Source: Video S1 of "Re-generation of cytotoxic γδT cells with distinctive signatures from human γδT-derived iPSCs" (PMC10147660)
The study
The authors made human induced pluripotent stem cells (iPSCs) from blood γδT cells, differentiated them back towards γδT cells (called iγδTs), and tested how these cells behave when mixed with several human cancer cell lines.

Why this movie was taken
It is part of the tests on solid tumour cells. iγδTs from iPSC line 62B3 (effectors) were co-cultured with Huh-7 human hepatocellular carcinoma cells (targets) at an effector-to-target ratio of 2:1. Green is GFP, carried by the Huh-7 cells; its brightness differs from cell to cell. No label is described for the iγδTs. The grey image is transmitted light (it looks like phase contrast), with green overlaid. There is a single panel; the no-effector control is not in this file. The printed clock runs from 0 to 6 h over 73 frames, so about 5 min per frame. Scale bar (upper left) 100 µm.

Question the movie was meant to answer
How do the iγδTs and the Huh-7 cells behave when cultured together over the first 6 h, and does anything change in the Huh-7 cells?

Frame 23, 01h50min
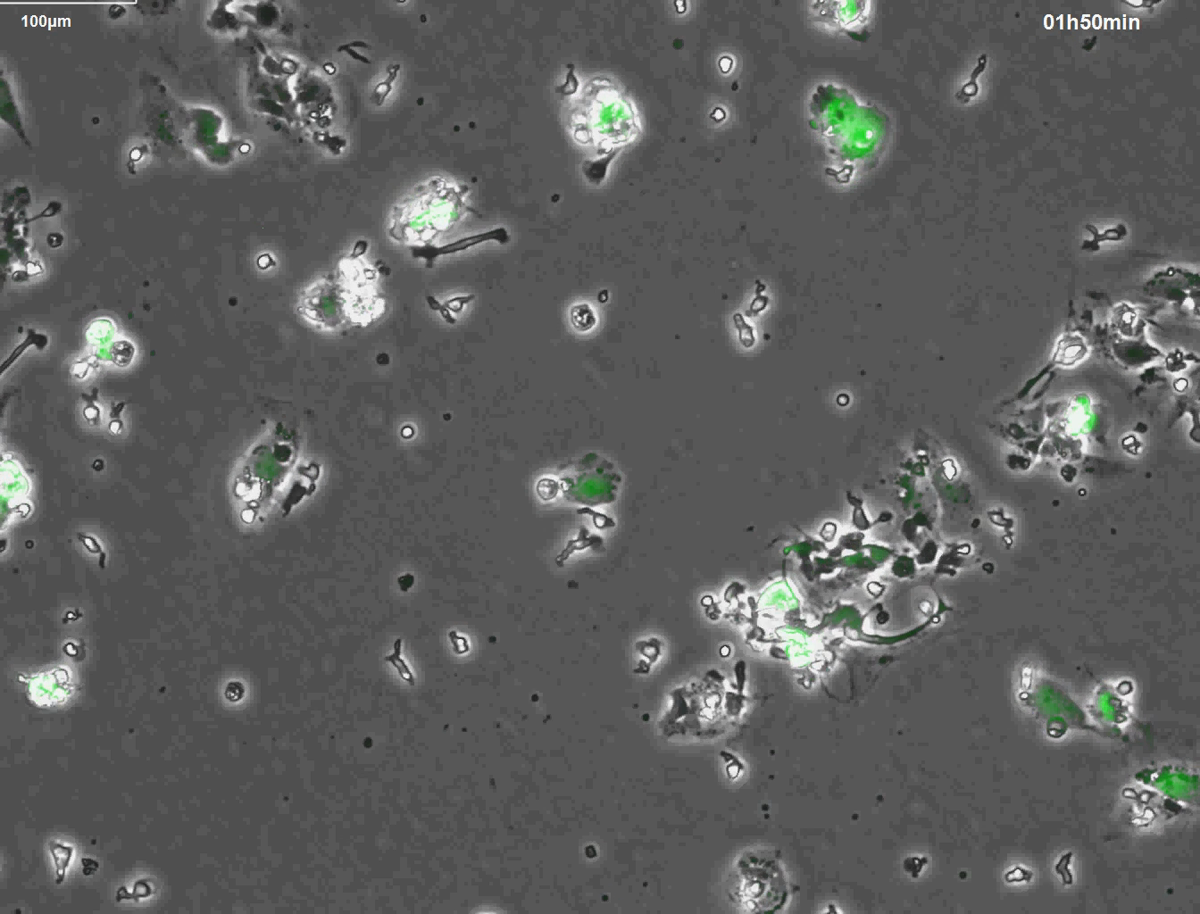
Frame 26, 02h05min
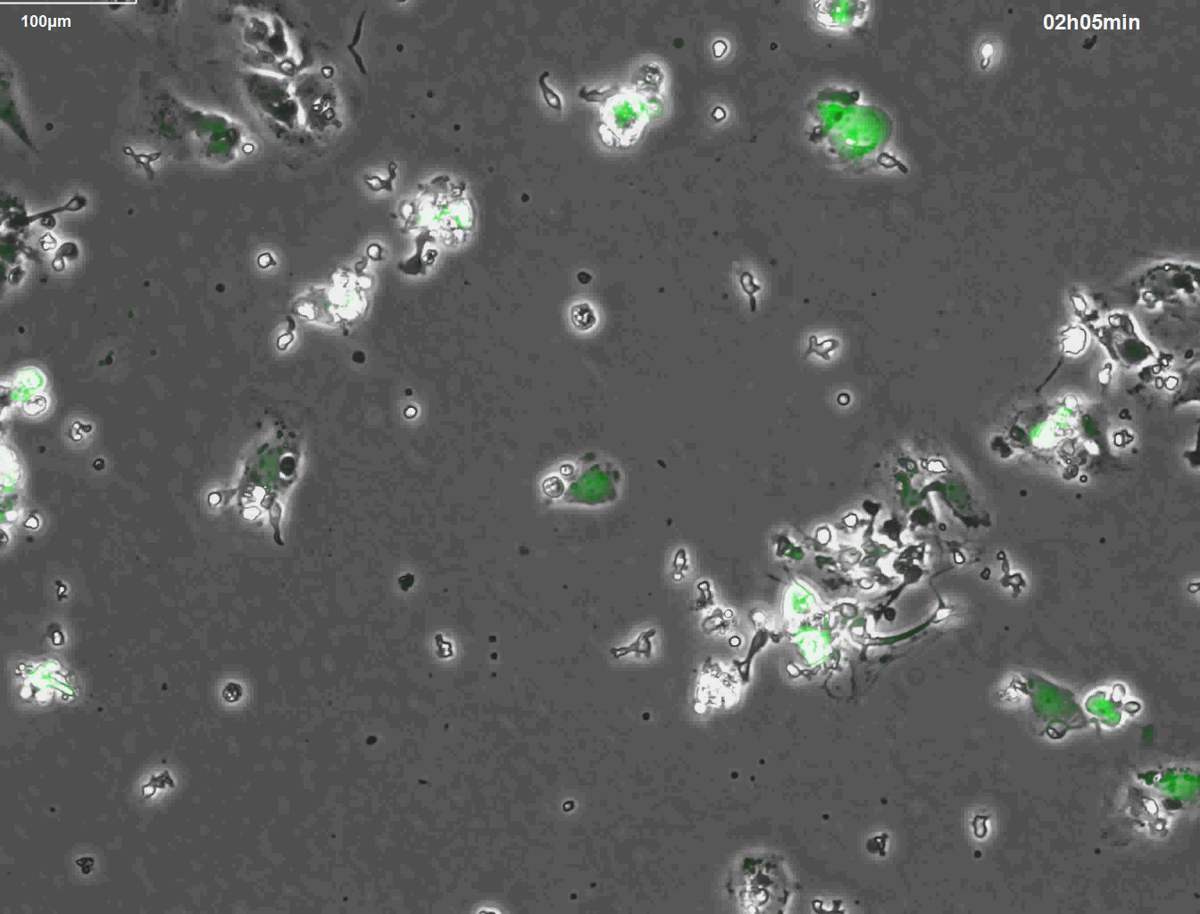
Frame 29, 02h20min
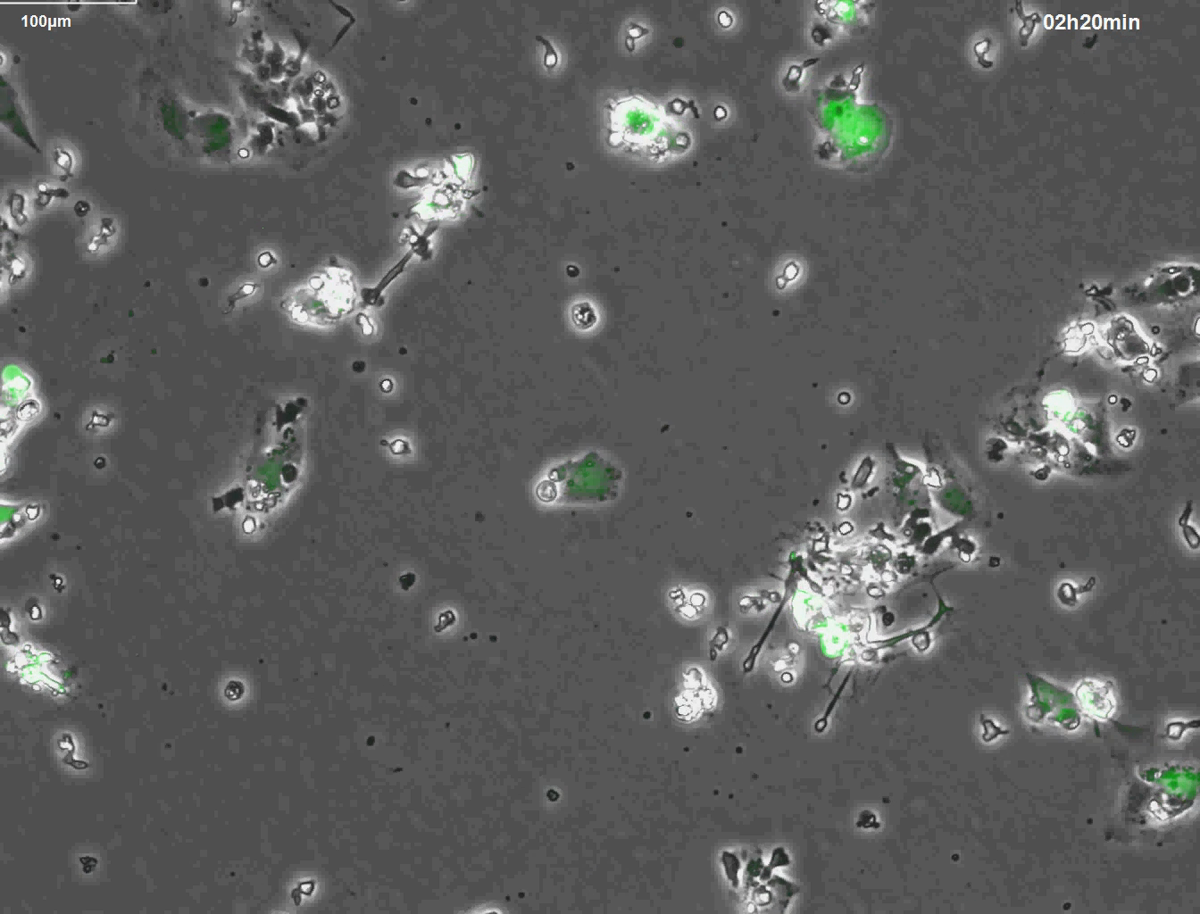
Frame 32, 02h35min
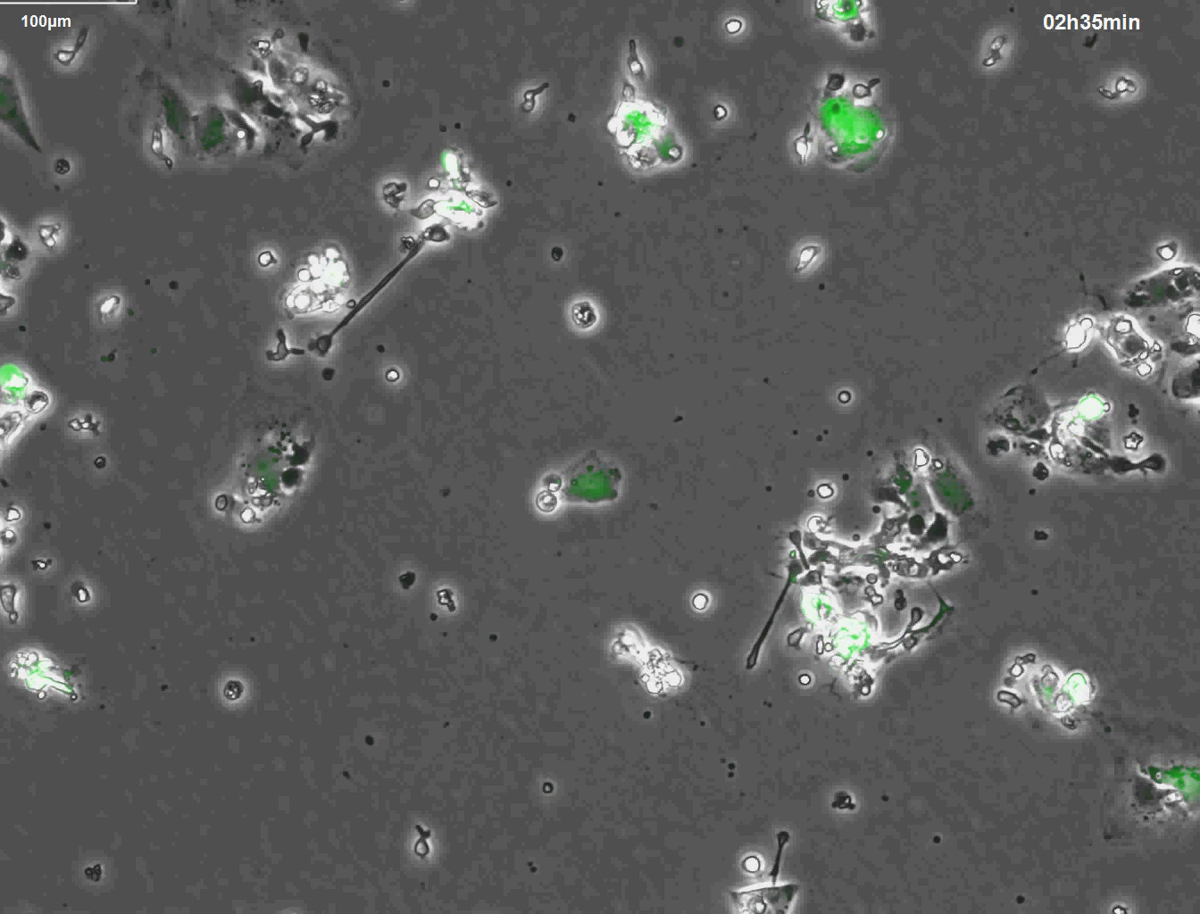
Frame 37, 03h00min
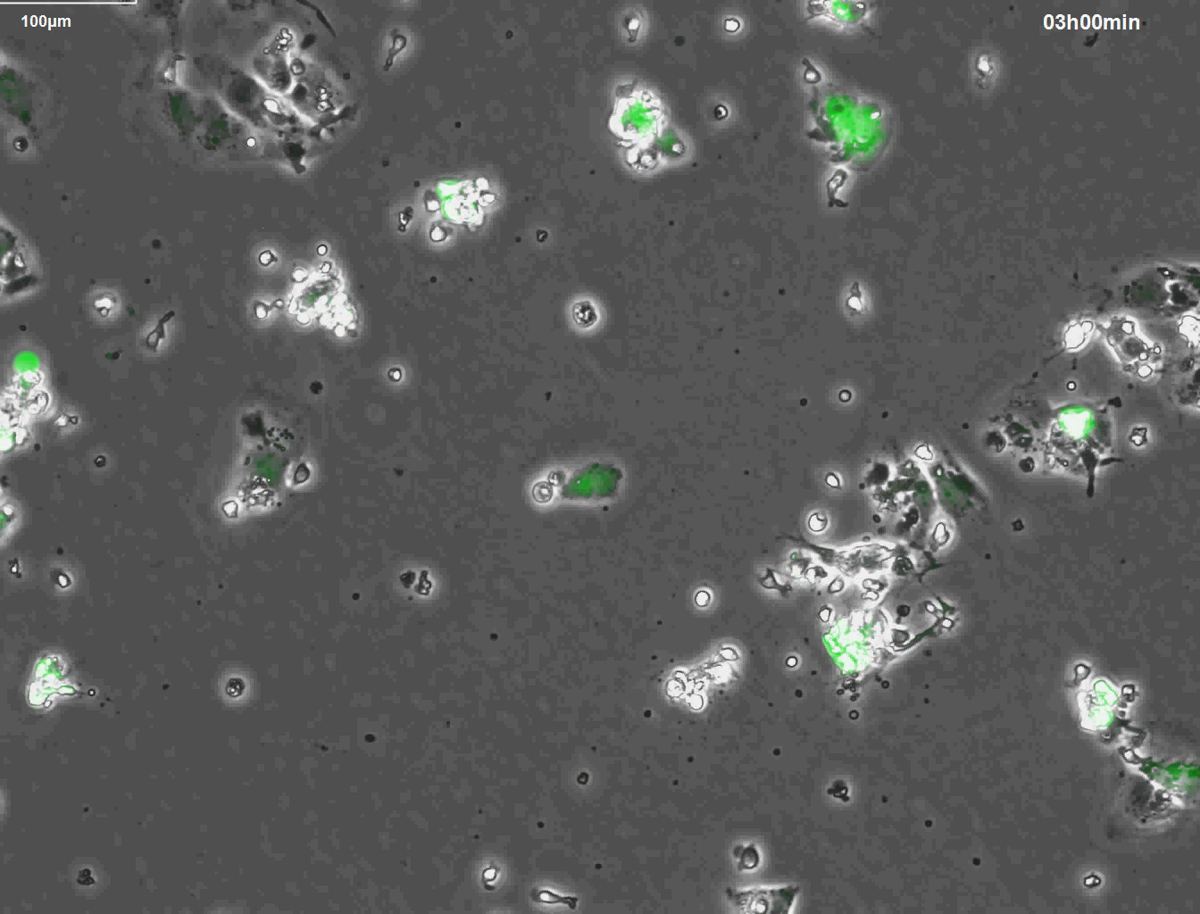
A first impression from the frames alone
An iγδT is drawn into a straight strand about 130 µm long before its rear releases from a collapsed target. Seen: a dark, straight strand anchored at the upper-central mass lengthens over about 30 min, its front passes the next target, and by 02h50min it has become a shorter, beaded cell. Similar strands leave the topmost mass (00h50min-01h00min), the island (02h20min-02h35min), the right-hand group (02h40min-02h50min) and the island's lower ball (03h45min). Most of these start on targets that have already contracted. Inference: the front disengages and crawls while the rear synapse or uropod stays glued, so detachment from a dying target may be the slow step in this iPSC-derived product. A membrane tether between two cells would look alike.

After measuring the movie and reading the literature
Killer cells stretch long beside tumour cells
A lab-grown immune cell, normally about 10 µm across, appears to be drawn out to about 130 µm and then let go at its rear; but only 1 of 11 such strands clearly ended this way, 4 seem to have sprung back to the tumour cells, and a shorter stretch was seen on bare dish.

Tests that came out against the wider claim come first. Of 11 target-anchored strands, only 1 (the main one) clearly ends by rear release on the front side; 3 possibly do, 4 appear to shorten back to their anchor and 3 are unclear. Anchors were clearly contracted in 5 of 11, spread in 3 and mixed in 3. One cell on bare dish, 56 µm from any segmented target, also went from compact to 55 µm and back. Labels, blood γδT cells, a target-free dish and adhesion blockers are absent and cannot be supplied. The claim that leaving a dying target is the slow step in this cell product is therefore unsupported.

What is seen remains striking. Between 02h15 and 02h45 a strand from near the upper-central Huh-7 mass lengthens from about 60 to 130 µm, and by 02h50 a shorter beaded cell lies on the front side. Segmentation gives 113-136 µm for frames 32-34. Drift does not explain this. The strand is 3-4 µm wide, not green, has a moving foot, and holds a swelling in frames 28-30. A whole stretched lymphocyte is the best reading of this single event. Two cautions: a second cell overlaps the front in frames 30-31, where only 53-61% of the line is dark and after which crude volume rises; and the upper end meets a small cell beside the mass, so the anchor may be a lymphocyte. Nanotubes are far thinner, and Huh-7 fibres in this field are thin, branched and static.

For the 11 anchored strands and the 1 free cell counted, a plain account suffices: crawling cells can be pulled long while part of them is stuck, and then either end may give way. Which adhesion holds is untested, as are tension (no clear recoil of the mass), target death and the lineage of the unlabelled, unsorted effectors.

The source paper says only that cells come into contact and are 'peeling off'; Figures 3, 4 and S3 and the methods passages measure target area and lysis, not effector shape. The nearest work I opened shows human T cells with a stuck rear stretching until the link breaks when calpain or calcium entry is blocked. Long attachment of blood γδT cells is also published. What is left as new is an instance, not a mechanism. A next test: labelled iγδT and blood γδT cells, 30 s frames, with and without targets, scoring which end lets go.

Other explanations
1. Two cells in series, or a swap, in frames 30-32 of the main event: about 0.2. For: second cell at the front, larger volume in frames 32-34. Against: one unbroken strand with one foot in frames 33-34. 
2. Anchor is a neighbouring lymphocyte, not the target: about 0.3, compatible with the leading explanation. For: small dark cell at the upper end that stays in frames 35-36. Against: it sits against the mass, which may be the true anchor. 
3. Membrane nanotube: about 0.03. Published NK-cell nanotubes 0.02-0.2 µm thick (rarely 0.4) and about 3-13 µm mean length, against 3-4 µm and 130 µm here. 
4. Huh-7 retraction fibre: about 0.03. These are thin, branched and static in the field; this one has a crawling foot. Lack of green is weak evidence because some Huh-7 are dim. 
5. Pulled by the target mass moving off: about 0.04. Mass centre moved about 27 px while the front moved about 100 px. No clear mass recoil at release, so tension itself is not shown. 
6. Ordinary crawling elongation, independent of targets: shown for one free cell; may underlie all strands. The strands over 85 µm were target-anchored only in the main event, so this cannot be ruled out by length.

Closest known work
Nearest: PMC2994845 (opened, keyword passages): human T cells on ICAM-1; when calpain or Ca2+ entry is blocked the rear stays stuck, the cell elongates, and forward movement breaks the link. Same: crawling front, stuck rear, snap. Differs: drug-treated, coated surface, no target. 
PMC10533871 (opened, passages): blood Vγ9Vδ2 T cells imaged with tumour cells; with HMBPP more than half never detach in 16 h. Same: long attachment. Differs: no stretching in passages read. 
PMC6122987 (opened, passages): NK detachment aided by CD16 shedding; long thin tails on rituximab. 
PMC3480409 (opened, passages): NK nanotubes, far thinner. 
PMC3428288 (opened, passages): T-cell uropod attachment-retraction cycles. 
PMC1828617 (opened, passages): NK serial contacts; no stretching in passages. 
PMC3808352 (search result only): neutrophil uropod retraction defect. 
Left as new: only the instance - undrugged iPSC-derived effectors on Huh-7, one reaching about 130 µm.

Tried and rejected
Automatic census of dark thin objects: finds the main strand but also Huh-7 edges and fibres, so not used for rates; its 'free' hits at the left edge lie on dim Huh-7 cells and were discarded by eye. Free-cell count over time as a test of slow release: 11-26, no clear trend, uninformative. Mass recoil at release: about 7 px, within outline jitter, so no evidence of tension. Segmentation breaks the strand in frames 28-31, so hand end points were used; intensity along the hand line is continuous in frames 33-34 (95-100% dark) but only 53-61% in frames 30-31, which speaks against certainty there. Outcome of each strand: went against 'release' as the general ending.

